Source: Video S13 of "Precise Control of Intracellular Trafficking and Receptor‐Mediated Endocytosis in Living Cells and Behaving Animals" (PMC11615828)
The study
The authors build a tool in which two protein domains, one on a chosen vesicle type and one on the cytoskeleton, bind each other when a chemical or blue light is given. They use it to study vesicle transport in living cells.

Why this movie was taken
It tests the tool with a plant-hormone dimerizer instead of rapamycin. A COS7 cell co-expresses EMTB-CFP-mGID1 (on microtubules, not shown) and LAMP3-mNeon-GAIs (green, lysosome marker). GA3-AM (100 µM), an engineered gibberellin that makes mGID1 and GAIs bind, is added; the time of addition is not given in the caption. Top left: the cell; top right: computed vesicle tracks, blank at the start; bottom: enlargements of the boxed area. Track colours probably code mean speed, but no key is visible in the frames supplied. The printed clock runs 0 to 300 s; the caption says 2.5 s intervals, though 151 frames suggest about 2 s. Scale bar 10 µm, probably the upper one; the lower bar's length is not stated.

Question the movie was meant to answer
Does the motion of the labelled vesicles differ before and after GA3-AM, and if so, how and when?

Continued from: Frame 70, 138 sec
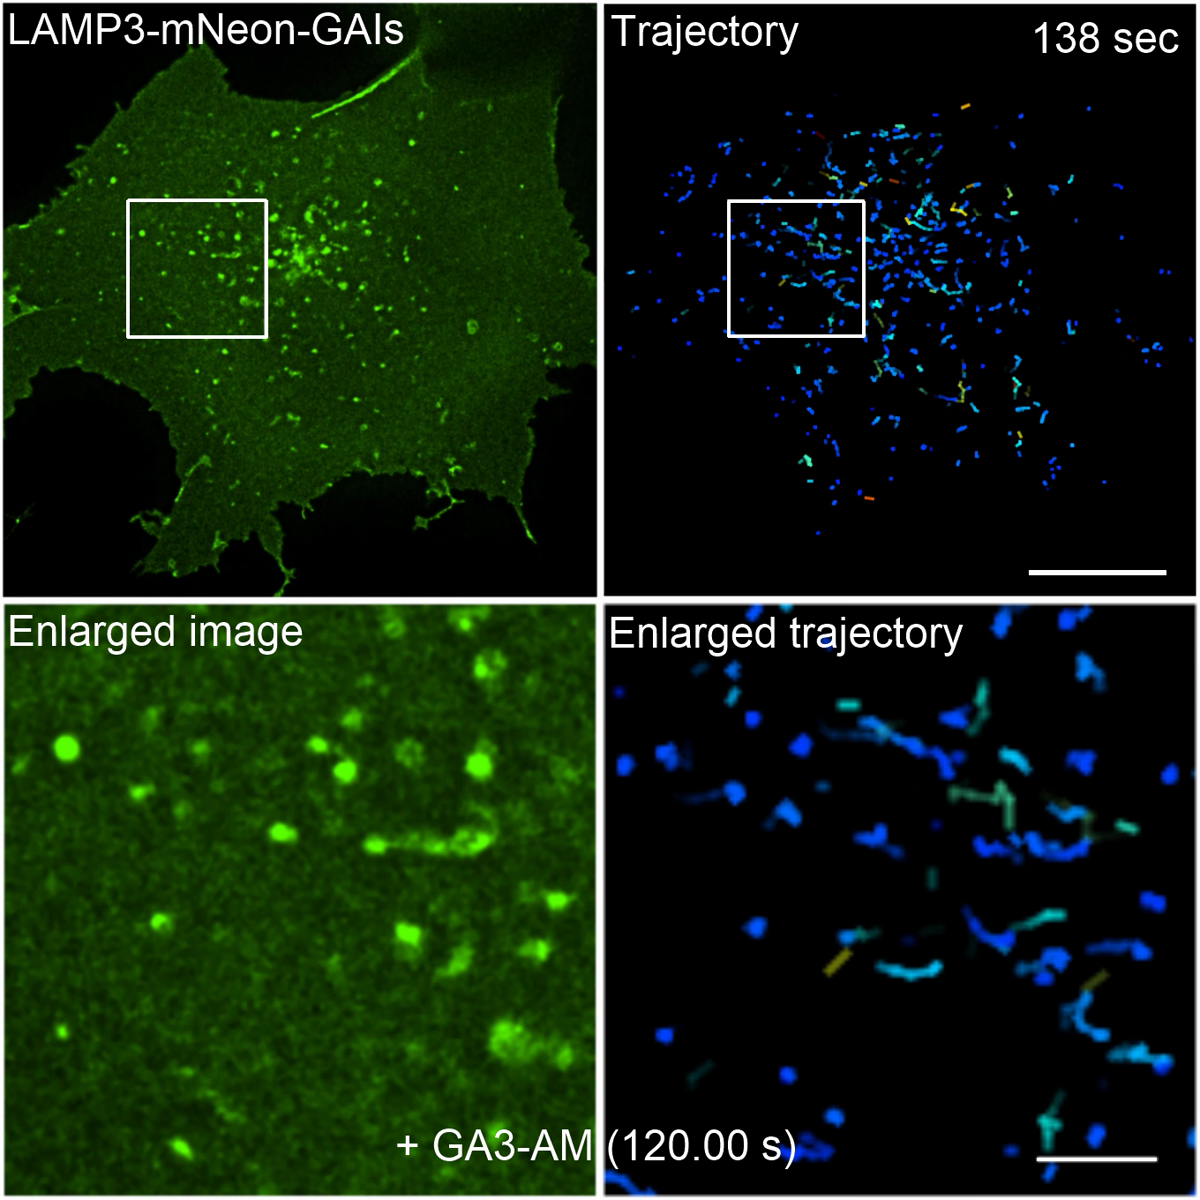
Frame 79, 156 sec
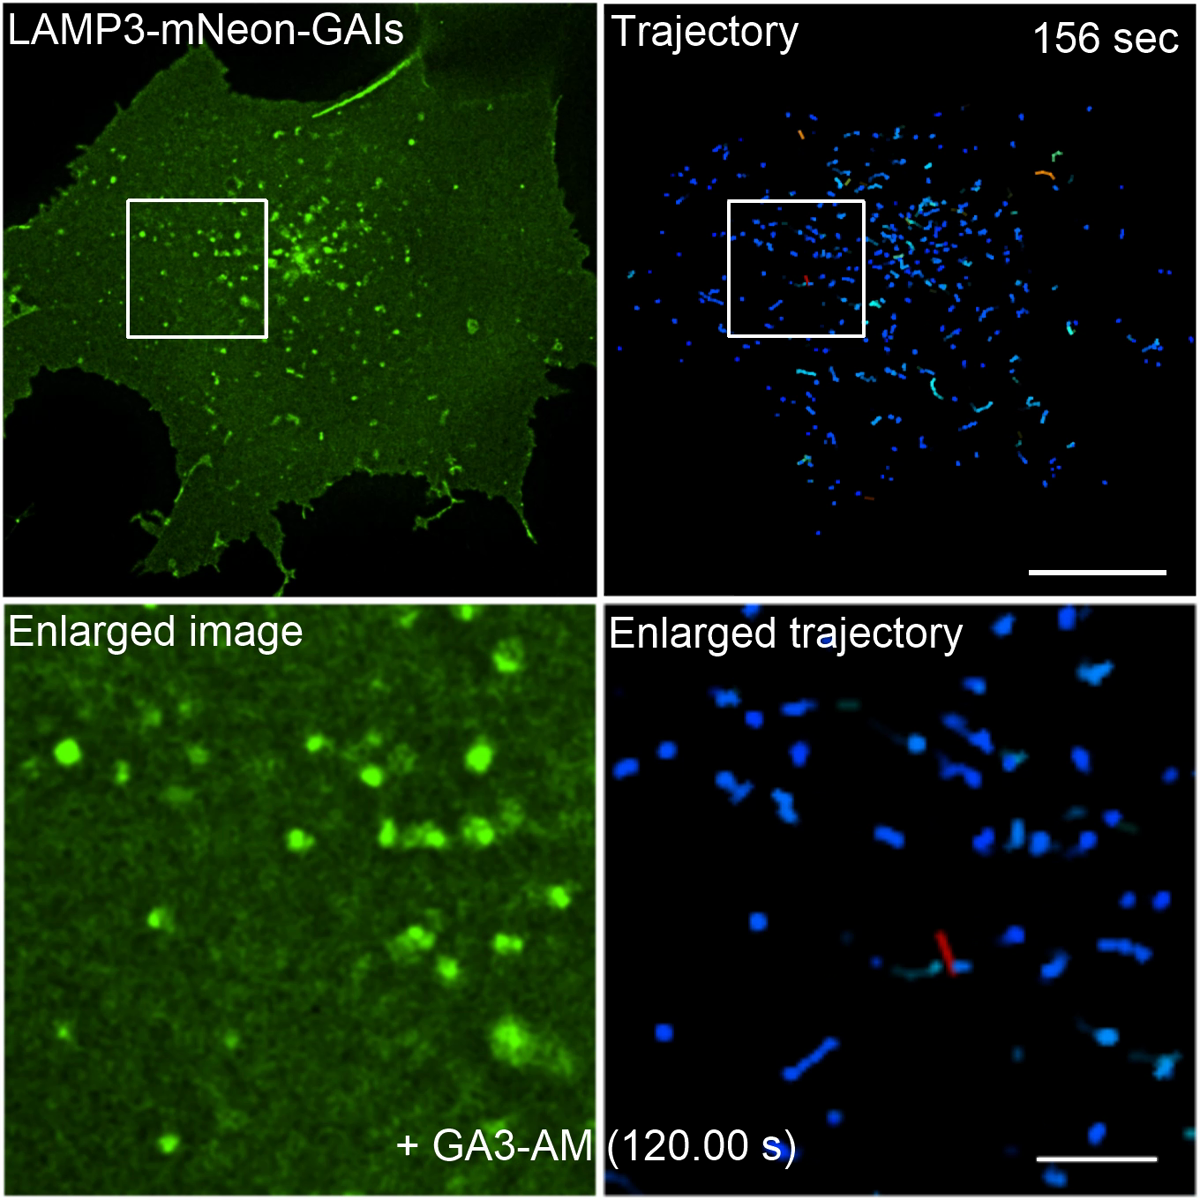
The remaining lysosome movement now dies down, as expected if GAIs–mGID1 links keep adding to those formed in the first 20 s after GA3-AM. By 156 s, 36 s after addition, most of the slowing is complete. In the enlarged region most lysosomes leave compact tracks. Old tracks fade, but few new long ones replace them, whereas runs of 1–3 µm were common before addition. Several bright bodies and the large organelle hardly change position. Others creep 0.3–0.5 µm, some inward and one outward, so the cell is not simply drifting.

Suppression is incomplete. A faint organelle that had barely moved travels about 0.9 µm inward between 148 and 156 s, at only about 0.1 µm/s, perhaps slowed by links or ordinary resistance. A single fast step of about 0.7 µm near 148 s does not continue and may be a tracking error. A fast track also appears elsewhere in the cell.

The beaded row resolves into at least three bodies, its outer end withdrawing slightly. This favours queued organelles or a dividing tubule over a stable, continuous membrane.

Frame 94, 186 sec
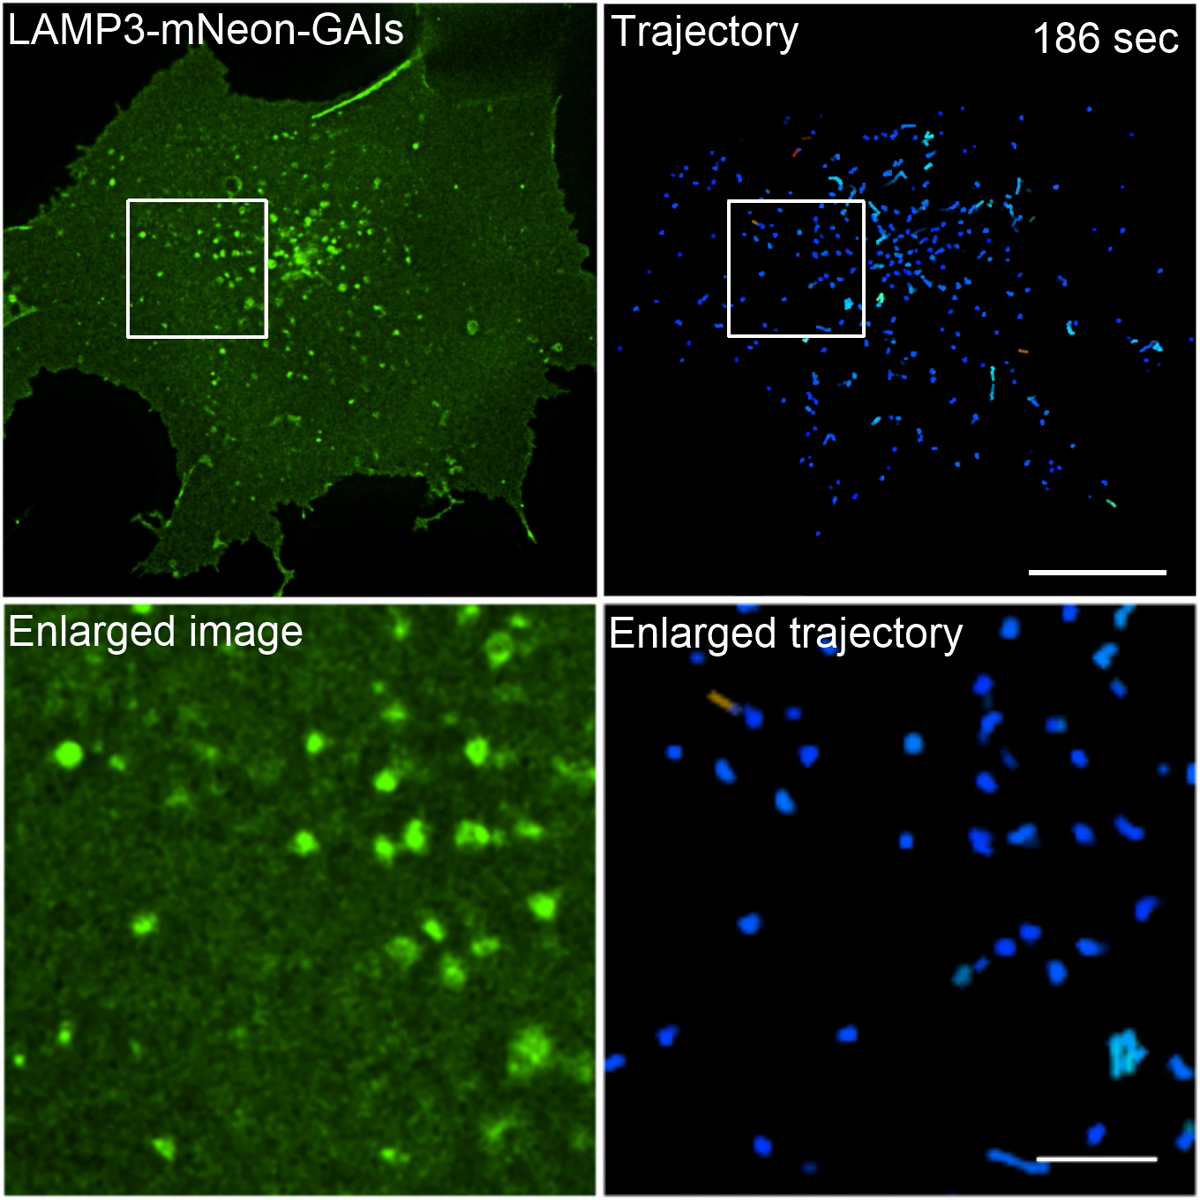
Most lysosomes are now held close to where they were, which strengthens the case that GAIs–mGID1 links formed after GA3-AM are resisting both kinesin and dynein. In the enlarged region, many bright organelles shift by no more than about 0.3 µm over 30 s, while earlier paths fade to compact dots with few long ones replacing them. Because lysosomes on both sides of the region stay put rather than drifting inward or outward, blocking only one motor direction fits poorly. Loss of microtubules could look similar: in the study's companion movie, LAMP1-labelled lysosomes in nocodazole-treated cells are also nearly still, and EMTB is not shown here.

The arrest is still incomplete. The large organelle creeps about 0.4 µm inward, and a lysosome outward of it creeps about 0.4 µm the other way by 174 s. The large one's dense zigzag track may be partly the tracker hopping across an irregular body. Another organelle lays down a path nearly 1 µm long by 186 s, and some fast tracks persist elsewhere, perhaps on organelles with fewer links.

The former beaded row remains separate bodies, the outer two drawing about 0.2 µm closer, which favours individually held organelles over one tubule.

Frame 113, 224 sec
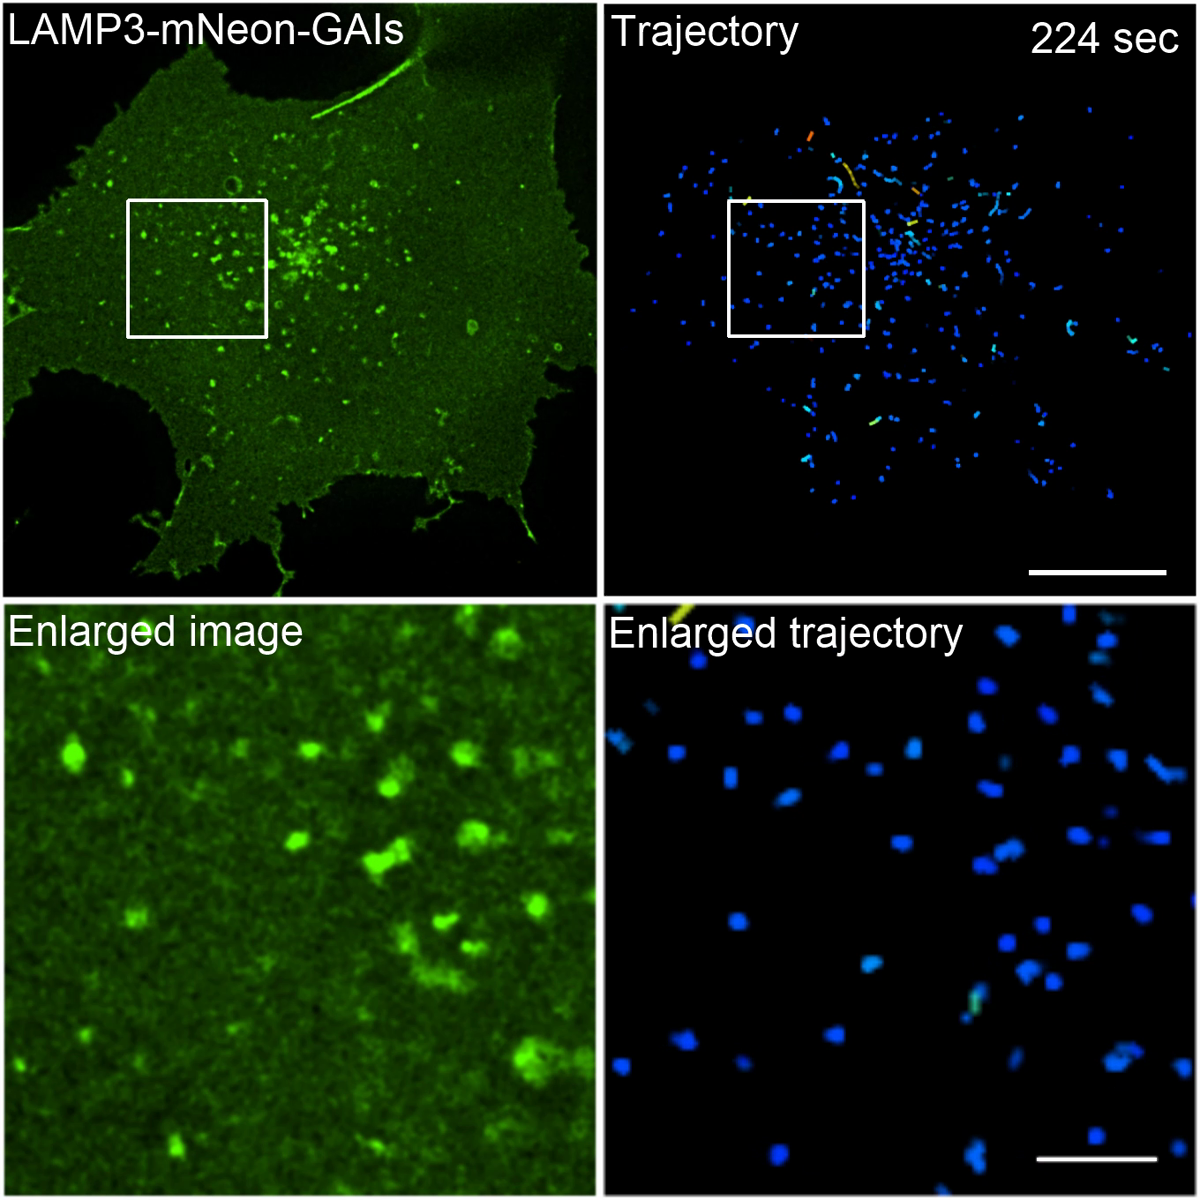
Lysosomes remain locked in place 66–104 s after GA3-AM, so the hold is sustained, as expected if many GAIs–mGID1 links act together and the loss of one is covered by the rest. In the enlarged region, most bright organelles end only about 0.1–0.35 µm from where they were 38 s earlier, and most tracks are compact dots. This residual jiggle probably reflects flexible tethers or microtubules bending. The large organelle stops creeping inward: it wavers about 0.2 µm outward and comes back, and its zigzag track shrinks to a small patch.

Short movements persist: two neighbouring lysosomes close from about 0.6 to 0.4 µm and touch by 218 s, but stay two-lobed, so fusion is not shown. A dim body near the former cluster looks like an arc almost 1 µm long by 224 s, perhaps membrane stretched between attachments, or several faint organelles overlapping. A few fast tracks appear elsewhere by 212–218 s, so some organelles probably escape the links, although tracking errors could contribute.

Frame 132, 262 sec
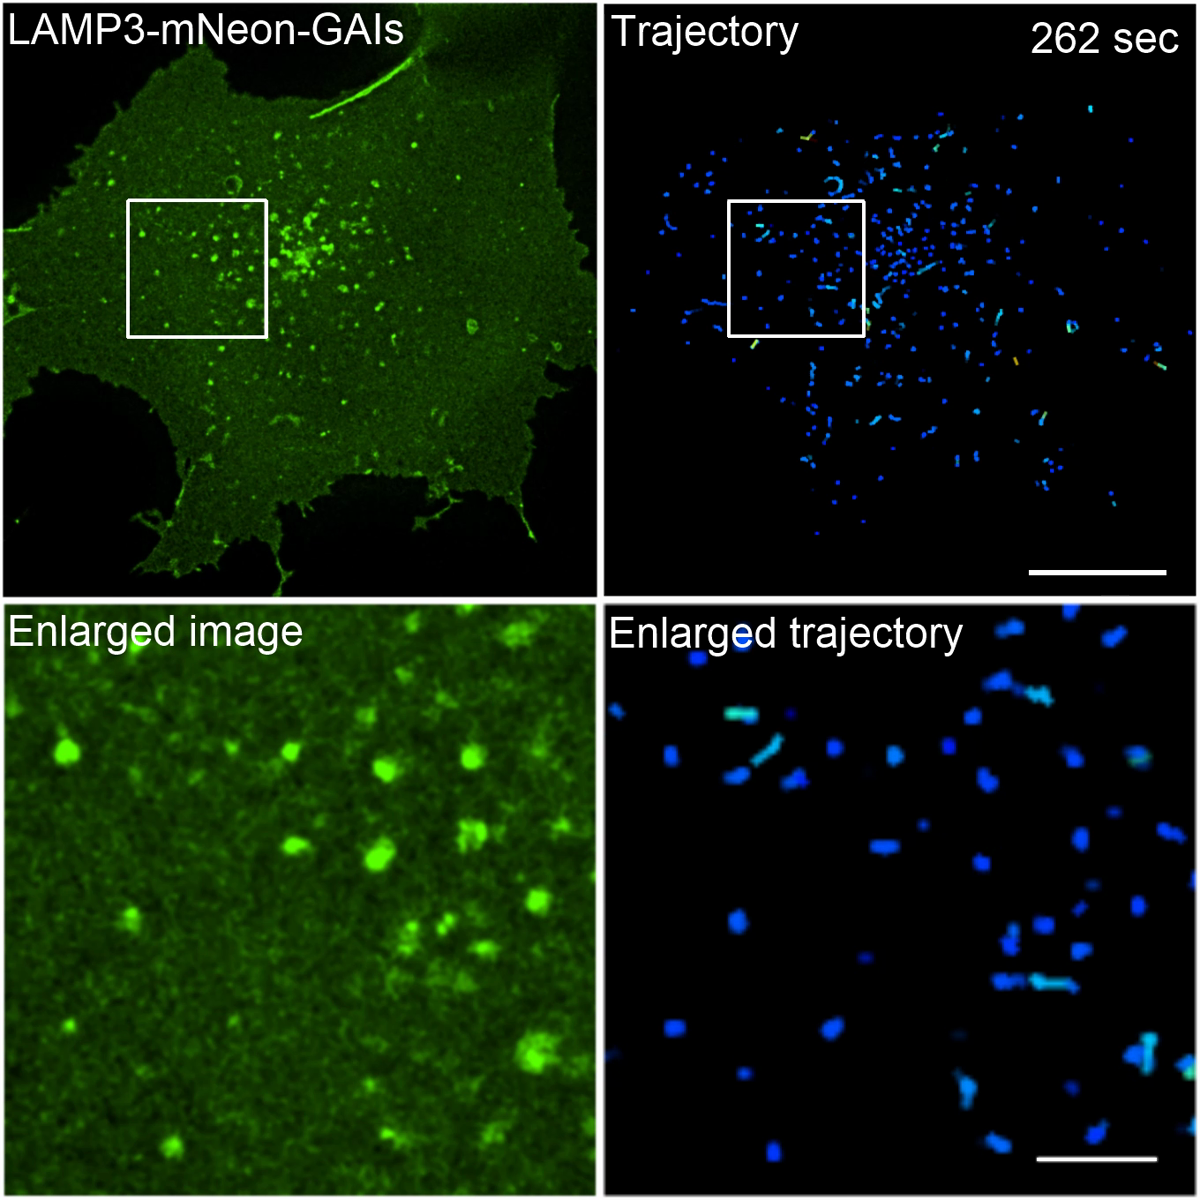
The hold on lysosomes lasts to 142 s after GA3-AM, with no general return of motor-driven runs. This fits multivalent GAIs–mGID1 linkage, although no washout tests its reversibility. In the enlarged region most bright organelles, the large one included, end within about 0.1–0.35 µm of where they were 38 s earlier, and their tracks stay compact.

The two touching lysosomes round up into one compact body by 244 s and remain so through 262 s. Fusion is now more plausible, but stacking below the resolution limit could look the same. Tethered membranes already in contact might still fuse, since fusion needs no transport. The dim arc fades into faint patches, favouring several faint organelles or loss of focus over a stable stretched tubule.

A few tracks of roughly 0.5–1 µm appear late on faint objects, and longer ones appear elsewhere in the cell. Some lysosomes probably escape, but faint bodies in a slowly noisier picture also make tracking errors likelier.

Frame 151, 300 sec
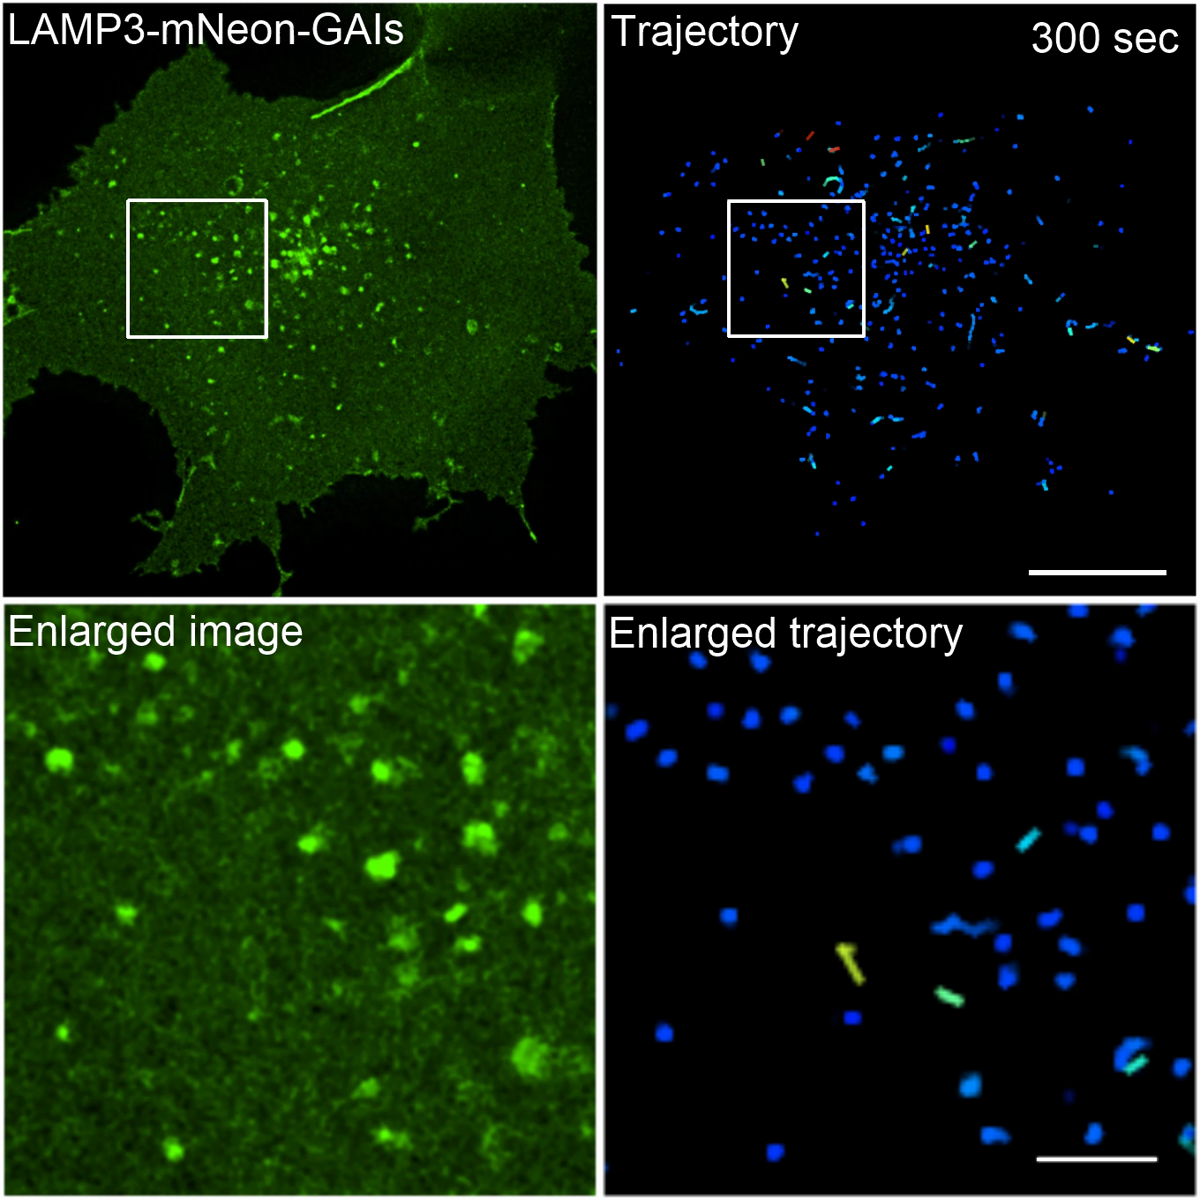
Most lysosomes are still held at 300 s, 180 s after GA3-AM, so enough GAIs–mGID1 links persist to resist the motors with no sign of recovery. In the enlarged region, the bright organelles, including the large one, end only about 0.05–0.3 µm from where they were 38 s earlier. Before addition, motors could carry a lysosome farther than that in one 2 s step. The cell edge and central cluster keep their form, which makes gross collapse an unlikely cause.

Two tracks near 1 µm finish by 268 s and fade without renewal. In the former cluster, a faint body leaves its neighbours and creeps about 1 µm outward between 274 and 300 s, at roughly 0.05 µm/s, perhaps with fewer links. Of the fast tracks after 294 s, one follows a faint spot moving outward at about 0.15 µm/s, so an occasional small organelle may still be carried; others match no clear organelle and are probably tracking errors.

Overall, bidirectional transport gave way to confinement mostly within 10–20 s of GA3-AM and almost fully by about 36 s. Tethering explains this best, but without EMTB images or a control lacking mGID1, microtubule or motor effects are not excluded.

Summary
Kinesin and dynein probably move this cell's lysosomes along microtubules. GA3-AM, once cleaved to GA3, should link GAIs on the lysosomes to mGID1 on those same microtubules. From 0 to 120 s, many lysosomes paused or jiggled while others ran 1–3 µm inward or outward, at up to about 0.6–0.7 µm/s, reversing, stretching, and meeting and leaving neighbours. The on-screen label puts GA3-AM addition at 120 s. Runs continued through 126 s, but from about 130 s mobility fell below anything in the baseline. In the enlarged region roughly half the fall came within 10 s and about 85% within 20 s, and it was nearly complete by 156 s. The hold lasted to 300 s, when bright organelles there shifted only about 0.05–0.3 µm over 38 s, against a median near 0.7 µm before. They stopped where they were, without gathering at the centre or the edge, as expected if many links resist motors of both directions. A few faint organelles still crept.

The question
Yes, motion differs, and the movie shows this clearly for this cell. The average 2 s step of bright organelles in the enlarged region falls from about 0.2–0.3 µm before to about 0.1 µm at 130–140 s and about 0.05 µm after 160 s. Fading of old tracks cannot explain it, because the organelles themselves stay put, and the whole cell does not drift or change form. Onset is fast: in other work 5 µM GA3-AM took about 2.4 min for 75% recruitment of a cytosolic protein to mitochondria [PMC8709788]; the 100 µM used here, and a need for few links per lysosome, may explain the difference. The cause is only partly answered, since this movie shows no microtubules and has no vehicle, mGID1-lacking or washout control. Companion movies help: vesicles in the related rapamycin system keep moving with DMSO or without the dimerizing tag, and TGN38 carriers also become confined after GA3-AM. But nocodazole-treated lysosomes are nearly still too, so microtubule loss would look alike.

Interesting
1. Before addition, lysosomes repeatedly met, looked like one body for a few seconds and parted again (12–18, 28–38, 82–86 and 110–114 s); afterward such cycles seemed rarer, and one pair that drew together stayed a single compact body from 244 s. Motor pulling may end contacts that could otherwise last or fuse. Confidence is moderate for the meetings and low for fusion, since overlap looks similar. Two-colour membrane and lumen-content exchange imaging, with motor inhibition, would test this.

2. A minority kept creeping after the general arrest, including a faint organelle that moved about 1 µm at 274–300 s. Faint organelles may carry too few GAIs to be held. Confidence is low to moderate, as faint objects track poorly. Residual speed could be compared with mNeon intensity and local EMTB-CFP, across GA3-AM doses.

3. The drop in motion is concentrated around the central cluster, including the enlarged region, where runs were common. Much of the outer cytoplasm was already confined before addition, with typical net shifts near 0.1 µm in 10 s, and changed little. Peripheral lysosomes may engage motors less or already be anchored, so the tool adds little there. Confidence is moderate for the pattern and low for the reason. Imaging EMTB, motors and peripheral lysosomes together, with and without mGID1, would test it.

